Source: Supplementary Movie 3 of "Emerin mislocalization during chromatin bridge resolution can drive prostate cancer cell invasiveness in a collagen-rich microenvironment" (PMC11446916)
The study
The authors study Emerin, a protein of the nuclear envelope and the connected endoplasmic reticulum membranes, in human prostate cancer cells and patient tumours. They ask how its location in the cell relates to micronuclei (small chromatin-containing bodies separate from the main nucleus) and to cell behaviour.

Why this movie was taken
It is one of several time-lapse recordings that follow Emerin in living cells through the cell cycle. The cells are PC-3 human prostate cancer cells stably expressing EGFP-tagged Emerin, on collagen-coated glass, treated with the topoisomerase II inhibitor ICRF-193 (written IRCF-193 in the caption). Single panel: the Emerin signal is colour coded, apparently blue for weak and green to yellow for strong (the scale is not given), over what looks like a purple-tinted transmitted-light image. There is no separate DNA marker. Confocal imaging, one frame every 5 min; the printed clock runs from 0 to 630 min. Scale bar 10 µm.

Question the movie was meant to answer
What happens to the treated cells, their nuclei and the Emerin signal over the recording?

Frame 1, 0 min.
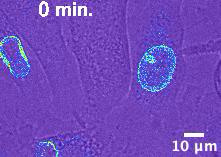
These PC-3 cells are in interphase, with Emerin held at intact nuclear envelopes. Emerin is a tail-anchored membrane protein made in the ER; it diffuses to the inner nuclear membrane and is retained there by binding A-type lamins and, through its LEM domain, the chromatin protein BAF. In mitosis, that scaffold normally comes apart, Emerin spreads through the ER, and it gathers again on the separated chromosomes as new envelopes form.

ICRF-193 locks topoisomerase II as a closed clamp on DNA, so sister chromatids stay entangled. In other cells this delays mitotic entry or makes segregation fail, leaving bridged, lobed, polyploid or micronucleated nuclei. The test is how nuclei and Emerin cope with that.

The most complete nucleus, roughly 19 by 24 µm, has a continuous Emerin rim, a weaker signal across its face and a brighter internal patch, probably an envelope fold or invagination. Faint Emerin beside one end is probably ER. The narrow neighbour concentrates Emerin along its flanks, perhaps where the envelope stands steeply or is folded; a third nucleus is only partly in view. No cell is rounded for mitosis and no clear micronucleus is visible, though without a DNA marker chromatin lacking Emerin could be missed.

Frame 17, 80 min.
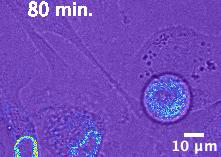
The cell with the most complete nucleus has entered mitosis despite ICRF-193, so a topoisomerase II-dependent G2 checkpoint has not held it back. The patch in its nucleus does behave as an envelope invagination: over the first 40 min it opened into a broad infolding facing the Emerin-containing cytoplasm. In other cells, dynein on the prophase envelope pulls it toward the centrosomes, indenting and then tearing it; that probably happened here, though centrosomes are unmarked.

Between 45 and 50 min the rim vanished and Emerin spread through the cell, as expected when mitotic phosphorylation frees it from lamins and BAF and it disperses into the ER. The cell was round by 60 min. It now spans about 24 µm, with Emerin weaker at its centre, probably where chromosomes and spindle exclude ER membranes. No segregation has begun.

The two other Emerin-positive cells keep their envelopes; their nuclei bend and fold as the cells move, so shape change alone does not signal mitosis.

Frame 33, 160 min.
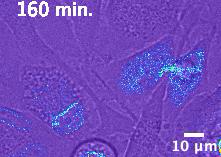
The entangled sister chromatids have apparently not separated cleanly: the cell divided, but its daughters remain joined by an Emerin-rich strand. Between 85 and 90 min the round cell split while blebbing violently, about 40 min after losing its envelope; blebbing at relaxed poles belongs to anaphase in other cells (PMC8065111). By 100 min there were two round daughters with dispersed Emerin.

From 110 min a bright Emerin strand crossed the cleavage site. At 120 min Emerin outlined an Emerin-poor space, probably chromatin, in one daughter, and the brightest part of that rim ran straight into the strand. That continuity favours a chromatin bridge wrapped in new envelope, though Emerin can also sit in the midbody (PMC6468536) and DNA is unmarked. The strand faded while the daughters flattened, but is now broad and bright and runs deep into one of them, perhaps slackened as they moved together. Much Emerin remains in the cytoplasm.

Since 120 min one daughter has carried a granular body 8-9 µm wide, where a bleb of similar size had clung to its outer pole. It is probably bleb material drawn back or engulfed, not a nucleus.

The neighbouring interphase nucleus keeps Emerin concentrated on its cytoplasm-facing side. A round cell entering the field already shows part of an Emerin rim, so it is probably not in mitosis.

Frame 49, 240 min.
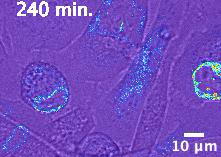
The two daughters have apparently fused back into one cell: the cleft between them closed from 160 to 170 min, and a single oval cell, about 40 µm long, contains all their Emerin. Furrow regression is the likely cause. In ICRF-193-treated avian cells deficient in the bridge-processing protein PICH, persistent DNA bridges were followed by abandoned cytokinesis and binucleation (PMC4686863).

The bright strand became an internal strut. From 190 to 225 min, as the cell drew out into a spindle, Emerin outlined an Emerin-poor oval on each side of it, both clearest at 205 and 220 min. At 195 and 220 min Emerin brighter than the cytoplasm still joined them. The cell therefore already looks binucleate, its nuclei probably tied by enveloped chromatin. These rims are thin and broken beside those of the neighbours, and by 240 min they have blurred while Emerin fills the cytoplasm, so retention at the new envelopes is probably slow; a focus change could add to the blur.

The granular body lay beside the strut until about 210 min and now sits at the cell's flank.

The neighbouring cell has rounded up with its indented envelope intact, perhaps approaching mitosis. A strongly expressing cell entering nearby also has an intact, indented interphase nucleus.

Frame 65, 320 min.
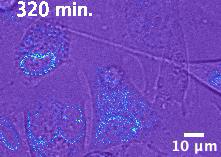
The fused cell again shows Emerin at a nuclear edge, but probably at only one of its two nuclei. From 255 to 305 min the cell shortened from a long spindle into a broad triangle, while an elongated cell crossed it between about 260 and 280 min, and its Emerin looked scattered. By 320 min Emerin outlines one oval Emerin-poor space, about 22 by 14 µm, brightest at one end. This is most simply one of the two ovals seen at 205 and 220 min, its bright end perhaps the foot of the old strand or a fold. The other oval may lie out of the focal plane or be hidden by diffuse Emerin; a merger into a single nucleus is possible but not shown. Because the cell changed height as it spread, focus could explain much of the rim's loss and return. Emerin still fills the cytoplasm nearly four hours after cleavage, so retention at the envelope remains incomplete.

The granular body now sits at the end of the cell opposite this nucleus.

The rounded neighbour has not entered mitosis: its envelope stays intact and indented toward granular cytoplasm, so I read its rounding too readily as preparation for division. The cell that has crawled past the fused one since about 225 min has a large nucleus deeply notched into lobes, consistent with polyploidy but of unseen origin.

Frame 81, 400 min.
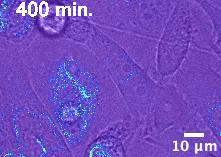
Both nuclei of the fused cell are probably in view again, with Emerin running between them. The oval rim seen at 320 min deformed by 345 min, and by 360 min Emerin had concentrated into a long bright line. At 375 min that line ran from the closed rim of the lower nucleus, past the granular body, along the edge of a second Emerin-poor area in the cell's other half; its Emerin stayed brighter than the cytoplasm all the way. About 20 µm of it remains bright. It is probably the second nucleus's envelope, folded or seen edge-on, continuous with what is left of the bridge strand.

The granular body, about 8 µm wide, moved from the cell's end to between the nuclei. It is probably the body carried since just after division, so its travel apart from either nucleus argues against a micronucleus; it may be a bleb remnant or organelle cluster pressing on the envelope. DNA is unmarked.

Emerin still fills the cytoplasm five hours after cleavage. The large lobed neighbour keeps its envelope but refolds continually, showing that interphase nuclei also deform strongly here.

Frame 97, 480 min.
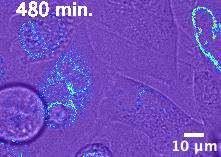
A second treated cell has entered mitosis: the large lobed neighbour still had an Emerin rim at 430 min, lost it by 435 min as Emerin dispersed, and rounded to about 28 µm by 440 min. It has stayed round since and probably squeezes the fused cell. A large, lobed nucleus and ICRF-193 did not stop it from starting mitosis.

The fused cell keeps its two nuclei tied by Emerin. At 470 min both had rims, and the strut between them was more than twice as bright as the cytoplasm, favouring an enveloped bridge or a narrow connecting fold. The isolated line is about 8 µm long now.

The granular body, about 9 µm wide, lies against the lower nucleus, whose rim was nearly closed around it at 470 min and now arches over it. The arc is wider than the body and joins the strut, so it is better read as nuclear envelope with the body lying over or pressing on it than as a micronucleus.

A granular cell below the fused one rounded at 445-465 min with a bright intact rim, and the small neighbour rounded again with its envelope intact: rounding alone is not mitosis. A bright cell entering nearby has a crisply rimmed, folded nucleus, unlike the fused cell's, where Emerin remains widely cytoplasmic.

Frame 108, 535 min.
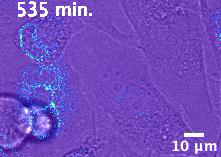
The fused cell's nuclei remain tied by Emerin. At 515 min it outlined a curved upper nucleus and a rounder Emerin-poor space beneath it, meeting at a shared bright boundary that ran on to a bright node over the granular body. The middle space may be a connecting lobe or organelle-poor cytoplasm between the nuclei. The joining Emerin was still about 1.5-1.8 times as bright as the cytoplasm from 525 to 535 min, although outlines are now fuzzier, and Emerin remains widely cytoplasmic eight hours after the first envelope broke down.

The mitotic neighbour stayed round and smooth to 530 min, about 95 min after losing its envelope and more than twice as long as the first cell. A delay in mitosis is probable, from entangled chromosomes or from a large chromosome set. At 535 min its edge has broken into refractile lumps, and a rounded mass over 10 µm wide covers the granular body. This mass is probably one of the neighbour's blebs, because the first cell also blebbed as it split; a change in the granular body itself cannot be excluded where the two overlap.

The small neighbour keeps its deeply indented interphase envelope.

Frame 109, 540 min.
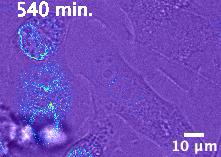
The second mitotic cell is contorting violently, about 105 min after its envelope broke down: within 5 min it has become a cluster of bright, refractile lumps. Its contractile cortex is probably driving blebs, as in the first cell when it split, so an attempt to leave mitosis is likely. No partition is visible, and death remains possible.

The refractile mass has shifted about 7 µm away from the fused cell's bright Emerin node, so it is separate from it and probably a bleb. Emerin still forms an arch from that node, about 13 µm wide, over an Emerin-poor space; with the mass moved aside, the arch looks like the envelope of the lower nucleus, though membrane around a dent is possible.

Between this node and the upper line, about 9 µm away, Emerin has dropped to the cytoplasmic level, whereas 5 min ago it joined them. The tie may have stretched, broken or tilted out of focus, perhaps as the blebbing cell pushes; one frame cannot tell. Emerin otherwise remains cytoplasmic.

The small neighbour's rim looks smoother and more closed, perhaps only from a changed focal plane.

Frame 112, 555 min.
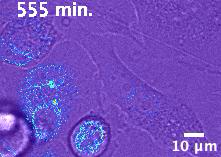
The arch in the fused cell is now best read as the envelope of its lower nucleus. The refractile mass swept across this space at 545 min and was gone by 550 min, yet the arch remained and now continues into a nearly complete oval, about 14 by 17 µm. Membrane around a dent should have relaxed once the mass left, and the oval is large for a micronucleus. A granular patch remains at the oval's far edge, so the old granular body probably persists there. Emerin marks two bright nodes about 9-10 µm apart, one on this rim and one on the upper nucleus's edge, and it has been no brighter than the cytoplasm between them since 540 min. They may be folds or the ends of a parted bridge. Much Emerin remains cytoplasmic.

The second mitotic cell regained a smoother outline as the mass withdrew, but a bright dome now overlies a rounder lobe. It may have split into stacked parts or still be blebbing; division and death remain unproven.

The granular cell below, probably the one that rounded earlier with its envelope intact, pulled in its tail and rounded to about 20 µm within 5 min. Its Emerin stays within a central zone, clear of the cortex, favouring a folded interphase nucleus, though early mitosis is possible. The small neighbour's nucleus is indented again, so its smoother rim was transient.

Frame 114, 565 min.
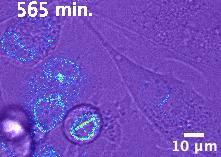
The fused cell again looks plainly binucleate. Emerin outlines an oval of about 15 by 18 µm and, from 560 min, a second, less complete rim in the other half. Some 5-7 µm of diffusely Emerin-positive cytoplasm separates them. The two nuclei probably descend from the two daughters' chromatin, enclosed separately when their cytoplasm merged. The Emerin tie traced until 535 min has not returned, so a chromatin bridge may have parted, although a thin bridge could lie out of plane. The upper node persists on or just inside its nucleus's lower edge, fitting a fold or bridge remnant, while the lower one has faded into the oval's rim. Much Emerin is still cytoplasmic.

The newly rounded cell below keeps a sharp envelope, now crossed or bounded by a straight, intense Emerin line about 11 µm long. This is probably a steep infolding seen edge-on, which favours interphase, though prophase remains possible.

The large cell that had been in mitosis keeps a refractile dome over a second lobe. Either may be a bleb or an unequal daughter; division or death is still unresolved.

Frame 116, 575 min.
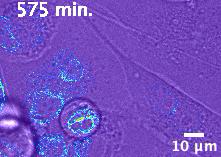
The fused cell remains binucleate, and whether its nuclei are still tied together is open. At 570 min Emerin formed a bright spur rising from the lower oval toward the node on the upper rim, with faint edges around an Emerin-poor space between them, but the gap itself was no brighter than the cytoplasm. That fits a connecting lobe or bridge remnant partly in focus, although ER around an organelle-free patch could look similar. By 575 min the spur is gone, 6-7 µm of diffuse Emerin again separates the nuclei, and the node has spread along the upper rim, as a fold in that envelope would if it opened or tilted.

The rounded neighbour has kept its envelope for about 20 min, whereas the first cell lost its rim before it was fully round. This favours interphase rounding, though late prophase remains possible. Its infolding persists, but the brightest stretch has shortened to about 5 µm.

The large blebbing cell keeps its refractile dome over a smoother lobe, its fate still unresolved.

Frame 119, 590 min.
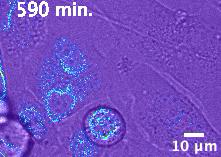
The fused cell's two nuclear compartments are probably being enclosed more completely, though not necessarily separately. Emerin makes a crisper, nearly closed rim around the lower compartment, about 15 by 17 µm, though better focus could contribute. A short Emerin spur has stayed on that rim from 580 min, pointing toward the upper compartment. Its persistence favours an envelope fold or remnant of the old bridge over a chance ER edge, but diffuse Emerin still fills most of the gap, so a continuous link is unproven.

The rounded neighbour reopens the question of mitosis. Its straight infolding lengthened again at 580 min, then disappeared between 585 and 590 min, leaving speckled Emerin across a central zone about 17 µm wide. The envelope may be breaking down, or the nucleus may have turned to show its folded surface face-on; Emerin remains clear of the cortex, unlike in the first mitotic cell.

The large blebbing cell's refractile dome has shrunk, but its fate remains unresolved.

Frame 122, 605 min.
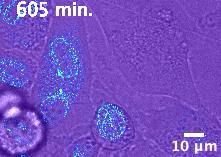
The rounded neighbour was in interphase, not entering mitosis: an oval Emerin rim, about 15 by 18 µm, is clear by 600 min and the cell is losing its tight round outline as it respreads. The speckled Emerin at 590 min was therefore probably the folded envelope seen face-on, and a small ring inside the nucleus at 605 min fits a remaining invagination.

The fused cell is elongating, and its upper compartment now has a nearly complete rim, about 20 by 12 µm, though focus may have helped. Emerin in the lower compartment's spur brightened to 600 min, then shrank to an intense point just above the rim. That point faces the upper compartment's node across about 9 µm of diffuse Emerin. They could be the two ends of a stretched or broken chromatin bridge, but no strand joins them and separate folds remain possible.

The large lumpy cell has pushed against the lower compartment, whose rim has faded there, perhaps by tilting out of focus. The cell's fate remains unresolved.

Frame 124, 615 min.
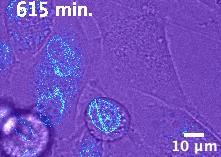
The fused cell's intense Emerin point now looks like part of the lower nuclear compartment's envelope, not a structure beside it. It enlarged at 610 min while touching the rim, and by 615 min it has softened into a peak continuous with a bright flank. A steep fold tilting or opening would do this, though a bridge stump drawn back into the envelope is also possible. The upper node keeps its place on the facing rim, and about 10 µm of diffuse Emerin still separates them with no strand.

The rounded neighbour is compact again, about 22 µm across, so I called its respreading too early. Its envelope is intact, and the straight infolding is back, crossing from rim to centre over about 12 µm. That recurrence shows one persistent fold being seen from changing angles.

The large lumpy cell now shows faint Emerin around a space of about 11 by 12 µm, after only a short line at 610 min. This is probably a nuclear envelope, making ongoing metaphase less likely, but it could be a newly formed or a dying nucleus.

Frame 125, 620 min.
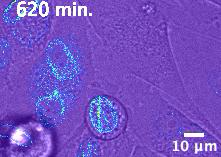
The fused cell now shows its two compartments as separately outlined nuclei. Emerin makes a cleaner, nearly closed rim around the upper one, about 21 µm long with an Emerin-poor interior, though sharper rims in neighbouring cells suggest a focus change helped. Its node has merged into that rim, which favours an envelope fold over a bridge stump there. The lower nucleus again carries a compact Emerin point just outside its rim, so the softening at 615 min was temporary. A small outward fold or a bridge stump remains possible, but 6-7 µm of diffuse Emerin still separates the nuclei with no strand.

The rounded neighbour's infolding now runs rim to rim, about 18 µm, with its strongest Emerin along it. It is probably a groove or sheet-like fold crossing an intact interphase nucleus.

The large lumpy cell is still shifting: its refractile dome covers the region where I saw a possible nucleus, leaving only Emerin streaks. That nucleus is unconfirmed, and the cell's fate unresolved.

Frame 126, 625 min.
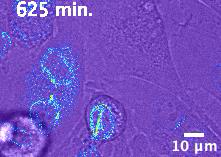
The fused cell's two nuclei again carry facing Emerin foci, so I was too quick to favour a simple fold when the upper node merged into its rim at 620 min. The node is back as a compact spot on the upper nucleus's lower edge, about 8 µm from a brighter point on the lower nucleus, which now tapers into that rim. Such recurrent pairing fits two stumps of the old chromatin bridge, each capped by envelope, but only diffuse Emerin lies between them, and opposed folds remain possible without a DNA marker.

The rounded neighbour's groove is a sharp, intense line about 13 µm long, tilted from its previous direction. The nucleus has probably turned within the cell, its envelope intact and still interphase.

The large lumpy cell's refractile dome has moved aside, and Emerin again loosely outlines a space about 11 µm across. This strengthens the case for a nucleus there and against metaphase, though it could still be a dying one.

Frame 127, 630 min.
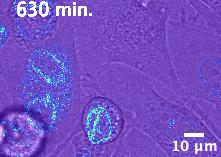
The recording ends with the fused cell still holding two Emerin-rimmed nuclei in one cytoplasm, the probable outcome of a failed division with entangled sister chromatids. The authors' caption likewise calls the product bi-nucleated. The facing foci persist but are dimmer; the lower one is now a streak about 6 µm long that merges with its rim. This suits envelope folds as well as bridge stumps, so the chromatin bridge stays unproven. Emerin still fills the cytoplasm about nine hours after cleavage, so recovery at the envelope is incomplete; no distinct micronucleus is established.

The rounded neighbour keeps a closed envelope, about 13 by 18 µm, and its groove has dimmed while the rim strengthens, probably as the fold tilts: interphase to the end.

The large blebbing cell, which lost its envelope about 195 min ago, looks rounder and smoother, its dome largely out of view. An Emerin streak inside its edge could equally be the fused cell's lower rim where the cells overlap, so I was too confident about a nucleus there. Whether it divided, left mitosis undivided or is dying remains unresolved.

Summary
Emerin is retained at the interphase nuclear envelope by lamins and BAF, disperses into the ER in mitosis, and normally returns to chromosomes as the envelope re-forms in telophase. ICRF-193 blocks topoisomerase II, leaving sister chromatids entangled. At 0 min the main cell had a continuous Emerin rim. The nucleus indented by 40 min, the rim was lost between 45 and 50 min, and the cell rounded. It split while blebbing at 85-90 min, but from 110 min an Emerin-rich strand, probably an envelope-wrapped chromatin bridge, joined the daughters. By 170 min they had merged into one cell, probably by furrow regression. Two Emerin-outlined compartments were already visible at 195-225 min and recurred, with an Emerin tie between them in several frames to 535 min. The tie was not traced from 540 min, and two rimmed nuclei remained at 630 min with much Emerin cytoplasmic. A neighbour with a lobed nucleus lost its envelope at 430-435 min, stayed round for about 95 min, then blebbed violently; its fate is unresolved. Other interphase nuclei folded strongly but kept their rims.

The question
The movie answers this for one cell: it entered mitosis, failed to complete division and became binucleate (compare 80, 90, 120, 170, 220, 470, 600 and 630 min), as the authors' caption also states. Its Emerin went from a sharp rim to dispersed, then returned to the envelope incompletely. Entangled chromatin is the likely cause; persistent DNA bridges precede abandoned cytokinesis in ICRF-193-treated, PICH-deficient avian cells (PMC4686863). DNA was not marked here, so the bridge and ploidy are inferred. No micronucleus is established: the granular body probably dates from about 120 min, where a bleb had been, and moved apart from the nuclei. A second cell entered mitosis but its outcome is unclear. With no untreated cells here, the drug's effect cannot be separated from cell-to-cell variation.

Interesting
1. Emerin remained abundant in the cytoplasm about nine hours after cleavage, while neighbours kept crisp rims. Retention at the new envelope may be defective, perhaps through poor lamin A/C or BAF recruitment. I am fairly sure of the persistence, not the cause; overexpression or focus could contribute. Test with FRAP, lamin A/C and BAF imaging, and untreated divisions.

2. The tie between the nuclei was about twice as bright as the cytoplasm at 470 and 500 min, but from 540 min only facing foci 8-12 µm apart remained, with little more than diffuse Emerin between them. A chromatin bridge may have parted, leaving capped stumps, or a fold may have tilted out of focus. In the study's companion recording of a treated cell (Supplementary Movie 1), a similar strand joined the daughters for over an hour and later left a compact Emerin focus. Confidence in rupture is low. Test with H2B imaging in z-stacks and correlative electron microscopy.

3. A granular cell rounded at 445-465 min, and probably the same cell again from 555 min, each time with its envelope intact; the lobed neighbour rounded only after its rim dispersed. Loss of the rim, not rounding, marks mitosis here. Contractility or weaker adhesion may round the interphase cell. I am confident of the rims, less so of the cause. Test with a cell-cycle reporter and myosin or ROCK inhibition.

